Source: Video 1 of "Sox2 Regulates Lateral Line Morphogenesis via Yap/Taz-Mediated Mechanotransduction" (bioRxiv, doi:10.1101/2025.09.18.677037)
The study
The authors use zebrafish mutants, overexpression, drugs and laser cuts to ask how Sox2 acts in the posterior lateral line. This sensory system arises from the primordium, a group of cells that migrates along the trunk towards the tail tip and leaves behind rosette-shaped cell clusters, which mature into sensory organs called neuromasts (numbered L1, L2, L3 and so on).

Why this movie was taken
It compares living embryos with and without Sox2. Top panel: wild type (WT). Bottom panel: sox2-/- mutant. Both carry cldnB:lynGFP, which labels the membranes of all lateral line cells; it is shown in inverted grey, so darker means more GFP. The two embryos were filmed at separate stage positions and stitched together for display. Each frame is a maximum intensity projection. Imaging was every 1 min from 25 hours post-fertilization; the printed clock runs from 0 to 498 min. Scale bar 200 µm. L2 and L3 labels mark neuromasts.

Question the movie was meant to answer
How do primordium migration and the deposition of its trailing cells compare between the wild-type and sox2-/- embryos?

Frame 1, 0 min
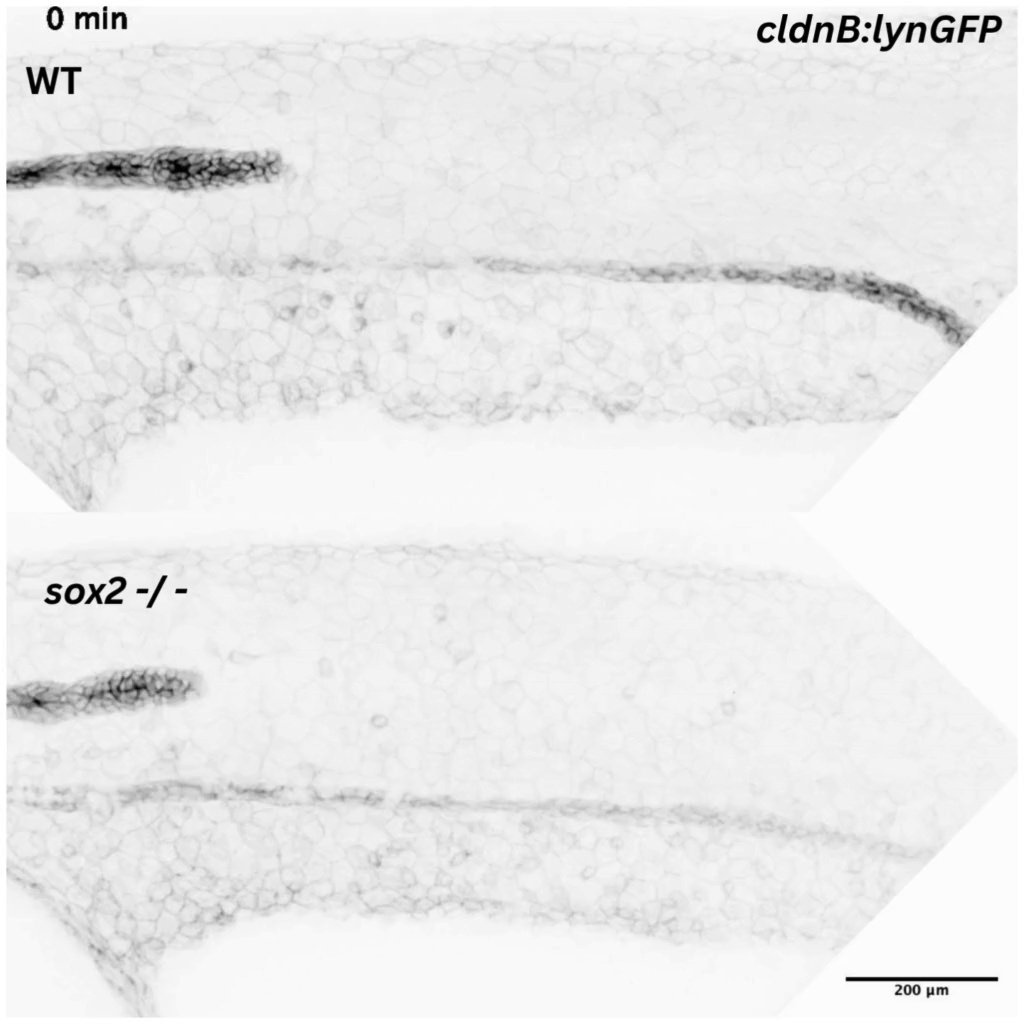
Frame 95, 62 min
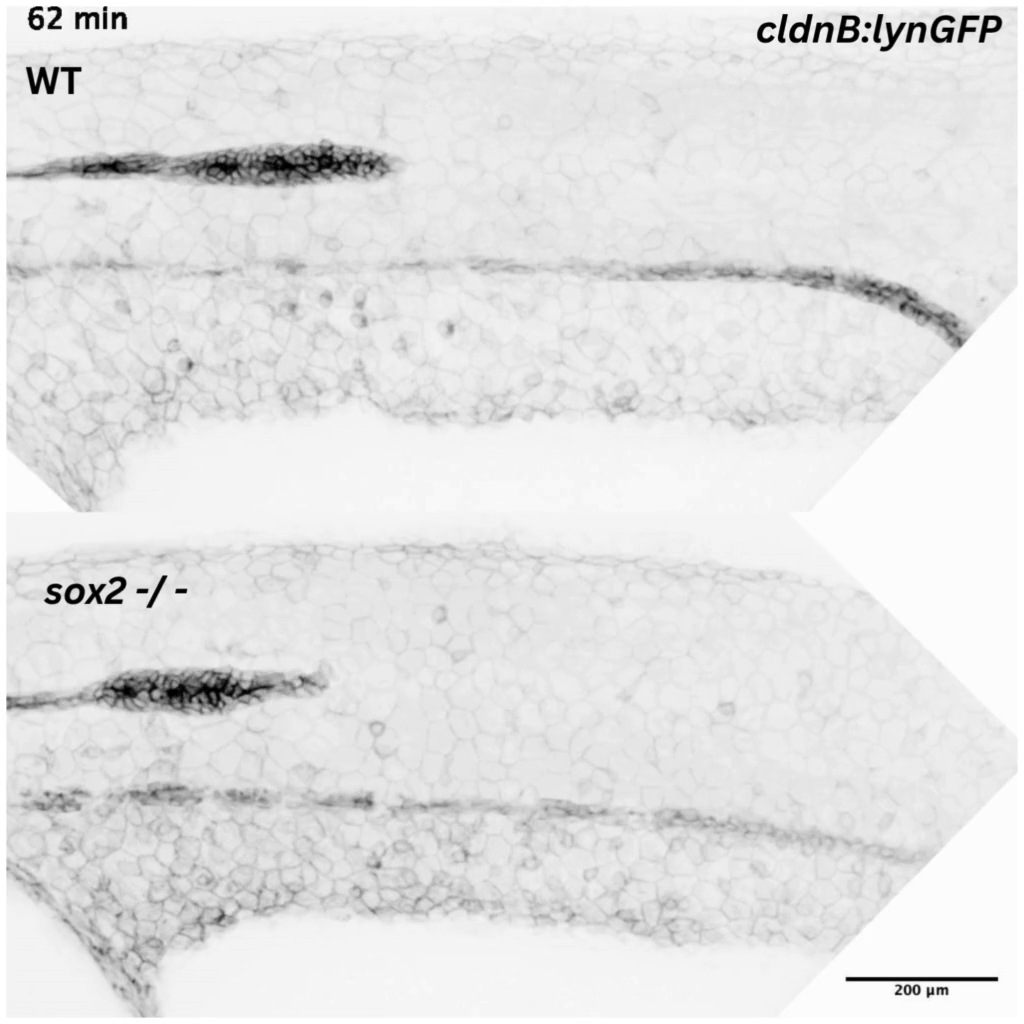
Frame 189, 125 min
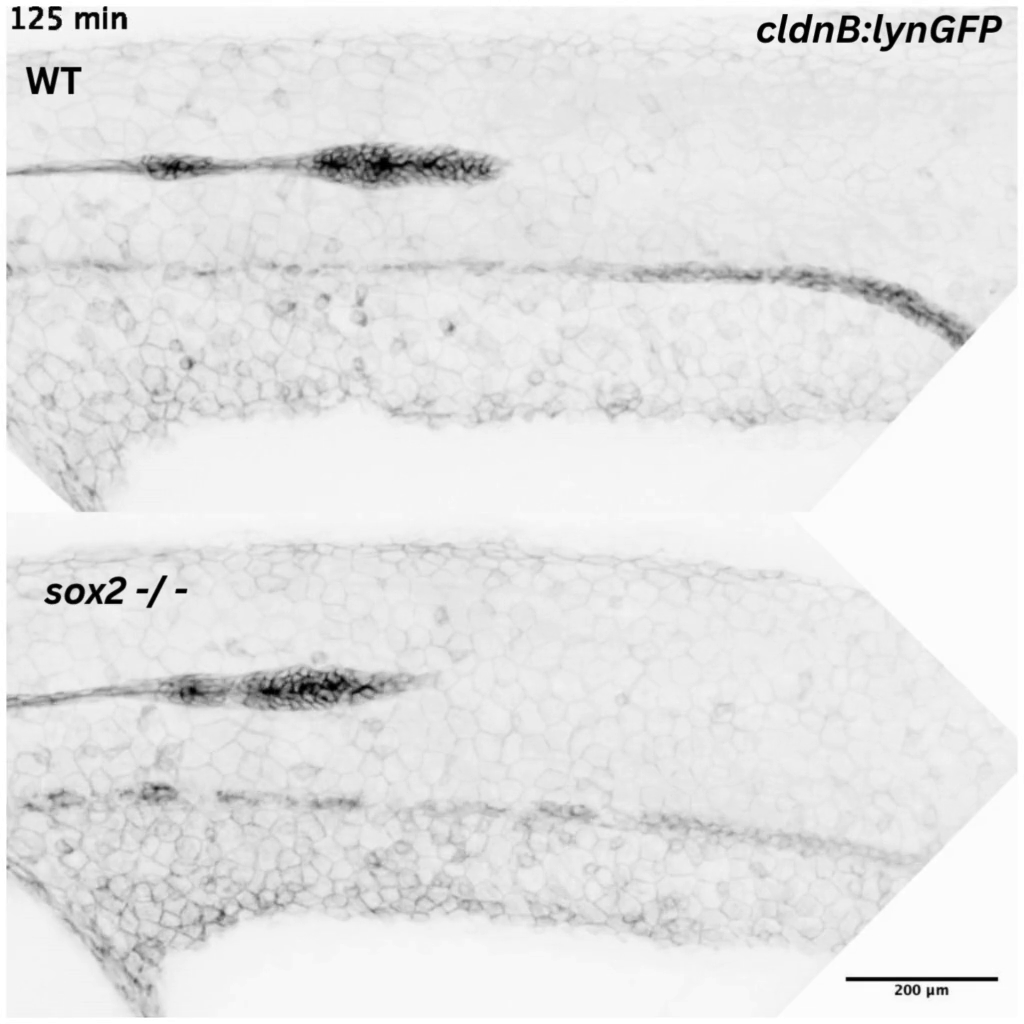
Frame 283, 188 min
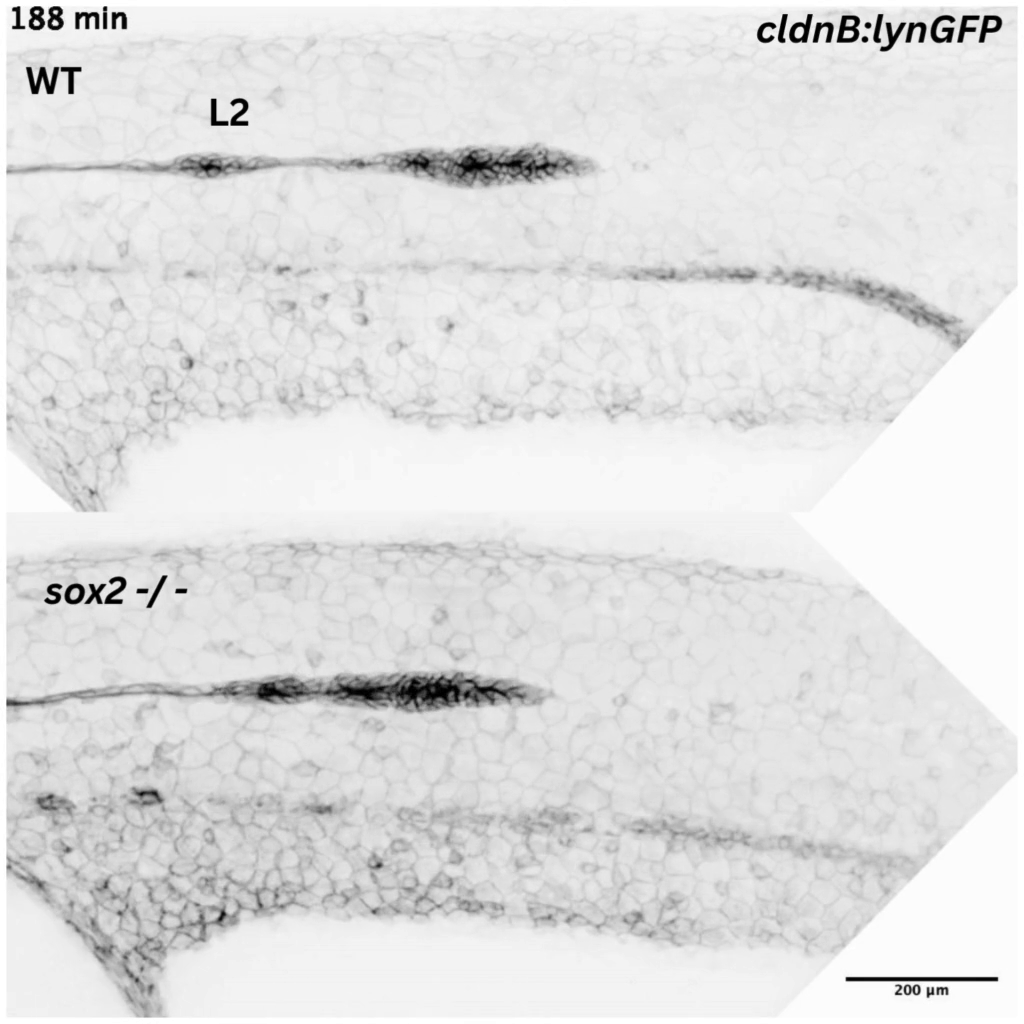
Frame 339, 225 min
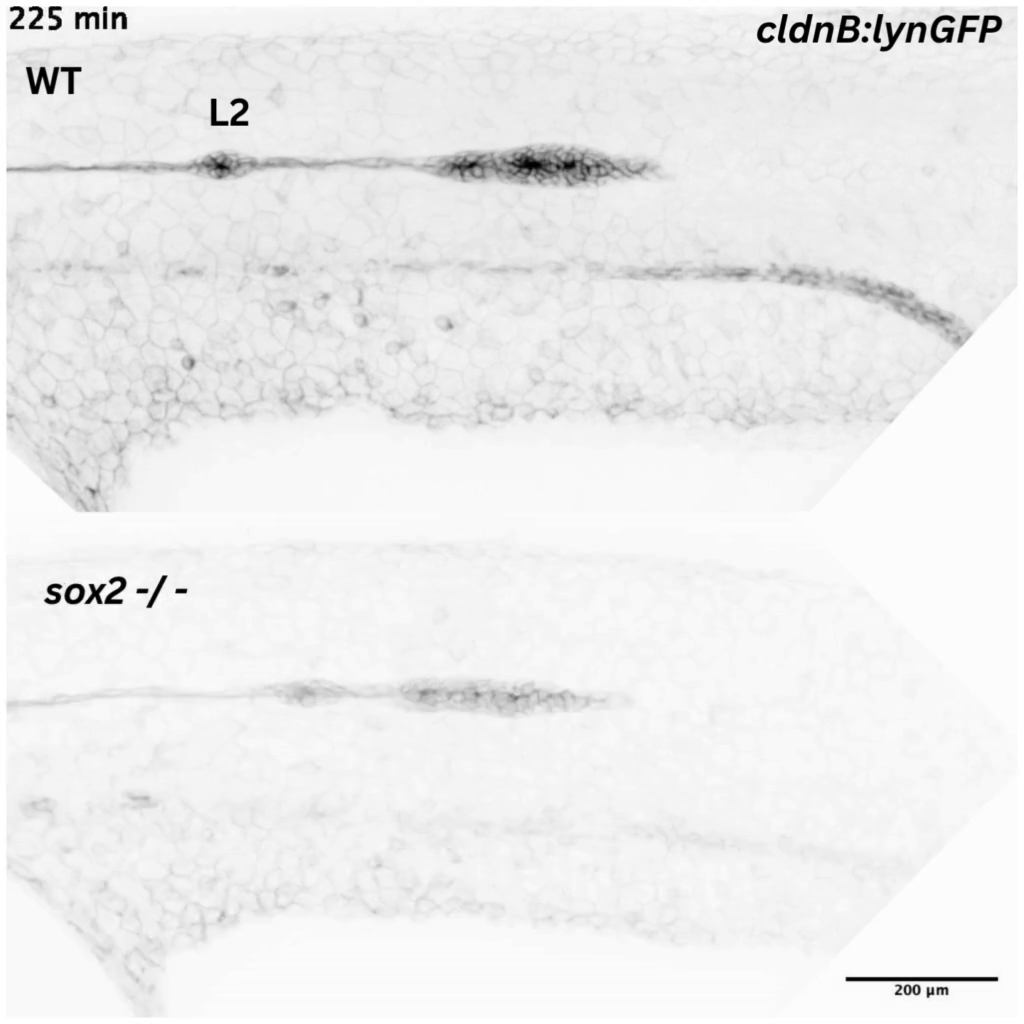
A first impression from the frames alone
Mutant release looks like repeated false starts: the rear constriction forms, closes and re-forms. Seen: a shallow waist at 0 min is gone by 30-40 min. A constriction at about 125-128 min is much less distinct at 157-170 min, when the primordium is one long body, and returns at 184-200 min before L2 leaves. For L3, a constriction at about 346 min is less distinct at 388 min and clear again by 433 min. Inference: the mutant may be able to start a boundary but not hold it, so rear cells are recaptured by the body. That is more specific than 'late deposition'. Possible causes are fluctuating rear motility, persistent adhesion, or a Wnt/Fgf boundary that has not been fixed. Alternatives are stretching of the front that hides the waist, projection angle, or normal behaviour before release (the wild type shows a possible weak version). One mutant embryo only.

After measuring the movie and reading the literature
Rear waist flickers in normal embryos too
The narrowing behind the migrating cell group comes and goes in the one sox2 mutant filmed (3 times), but it also does so in one of two normal embryos (4 times, at similar strength), so these movies do not show a mutant-specific failure to release; why it flickers is not known.

The lateral line primordium leaves its rearmost rosette behind as a neuromast, and a waist must form between that rosette and the moving body. The first reader saw this waist form, close and re-form in the sox2 mutant and suggested that the mutant starts a boundary but cannot hold it.

Three limits come first. There is one mutant and two wild types, so no effect of Sox2 on frequency can be tested. There are no nuclear labels, so movement of single cells across the waist is untested. And the mechanism I expected, fluctuating front and rear speeds, did not hold: correlations across seven release windows had mixed signs.

The fluctuation itself is there. After straightening the line and normalising each frame, the mutant shows 3 rises followed by falls, at 0-38, about 135-159 and about 351-383 min, at 4 of 4 settings and robust to shaken tracks. The first is compromised by the image edge. The second is partial, as a waist remains visible. The third is a change in membrane density; silhouette width shows it at only 1 of 4 settings. The rear rosette goes on to be deposited, though it is briefly unresolved near 380-390 min.

The specific reading fails its control. The wild type beside this mutant shows 0 intensity reclosures, but the wild type in Video 2 shows 4, two before L2 and two before L3, of similar size at every setting. One is plain by eye: a clear waist at frames 757-811, fuller at 847-865, then release. The yap/taz mutant also closes a waist, but it re-opens only late. The pooled rate is somewhat higher in the mutant (3 in 387 min against 4 in 784 min), which is too few to separate.

So the waist can flicker without loss of Sox2. Why is open. Length grew in 5 of 7 closures and shrank slightly in 2. In the mutant's L3 event a body rosette resolves into two beside the waist, which may fill it; that is an inference from one event.

The nearest paper, PMC13405218, reports rosettes fusing under compaction and splitting under stretch, sometimes in controls. PMC12190404 reports true instability after combined Sox2/Sox3 loss, with rosettes falling apart after deposition and cells rejoining; this movie does not show that. The source paper reports only delayed deposition for this movie, and the five figures opened show no release dynamics. What is left is small: the waist at the trailing rosette is not always one-way before normal release, in 1 of 2 wild types.

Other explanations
1. Mutant-only unstable boundary with recapture: ~0.07. For: 3 vs 0 in Video 1; sox2/sox3 morphant cells can reassociate (PMC12190404). Against: 4 events in the Video 2 wild type; the rear rosette goes on to deposition.
2. Sox2 loss makes the fluctuation commoner: ~0.10. For: higher pooled rate (0.47 vs 0.31 per h). Against: WT2 alone is 0.54 per h. Untestable at this sample size.
3. Projection, focus or display artefact: ~0.08. Against: per-frame normalisation, four settings, changing cell outlines. For: weak brightness correlation in the mutant, and the L3 width hardly changes.
4. Sub-explanations of the fluctuation, not exclusive: front slowing (looks right for WT2 near 453-464 min and yap near 482-514 min) or front stretching (sox2 L3, WT2 L3 532-565 min). Neither holds across windows.
5. Moving Wnt/Fgf boundary: untested, no reporter.

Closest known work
PMC13405218 (opened in passages; Development 2026), nearest: rosettes fuse when leading cells slow and split when trailing cells slow and the primordium stretches; such events were also sometimes seen in control embryos with periodic slowing and speeding. Same: reversible joining and separating, including in controls. Differs: mainly less-mature leading rosettes (mature trailing ones in 3/44 primordia), with a shown link to length change; here the waist is at the rosette about to be released and that link was not found in general.
PMC12190404 (opened in passages; Palardy et al. 2025): sox2MO1/sox3 double morphants, L1 delayed in 10/10, initial neuromasts fell apart in 6/10, some cells reassociated in 5/6 of those. Same: SoxB1 loss and unstable release. Differs: double knockdown and disassembly after deposition; here the rosette goes on to be deposited.
PMC12190344 (not opened): preprint with a near-identical abstract to PMC13405218.
Left as new: only that the waist at the trailing rosette can reopen before normal release, in 1 of 2 wild types.

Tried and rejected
First kymograph used the wrong wild-type rows. First valley tracker lost the mutant L3 rosette before 390 min and cut off part of the mutant strip; those values were discarded. The WT1 L2 series after 100 min in a check catches the wrong peak and is excluded later. yap tip positions after about 670 min give negative lengths and are not used. The front-rear speed mechanism that I first favoured was tested and did not hold across windows, so it was demoted.

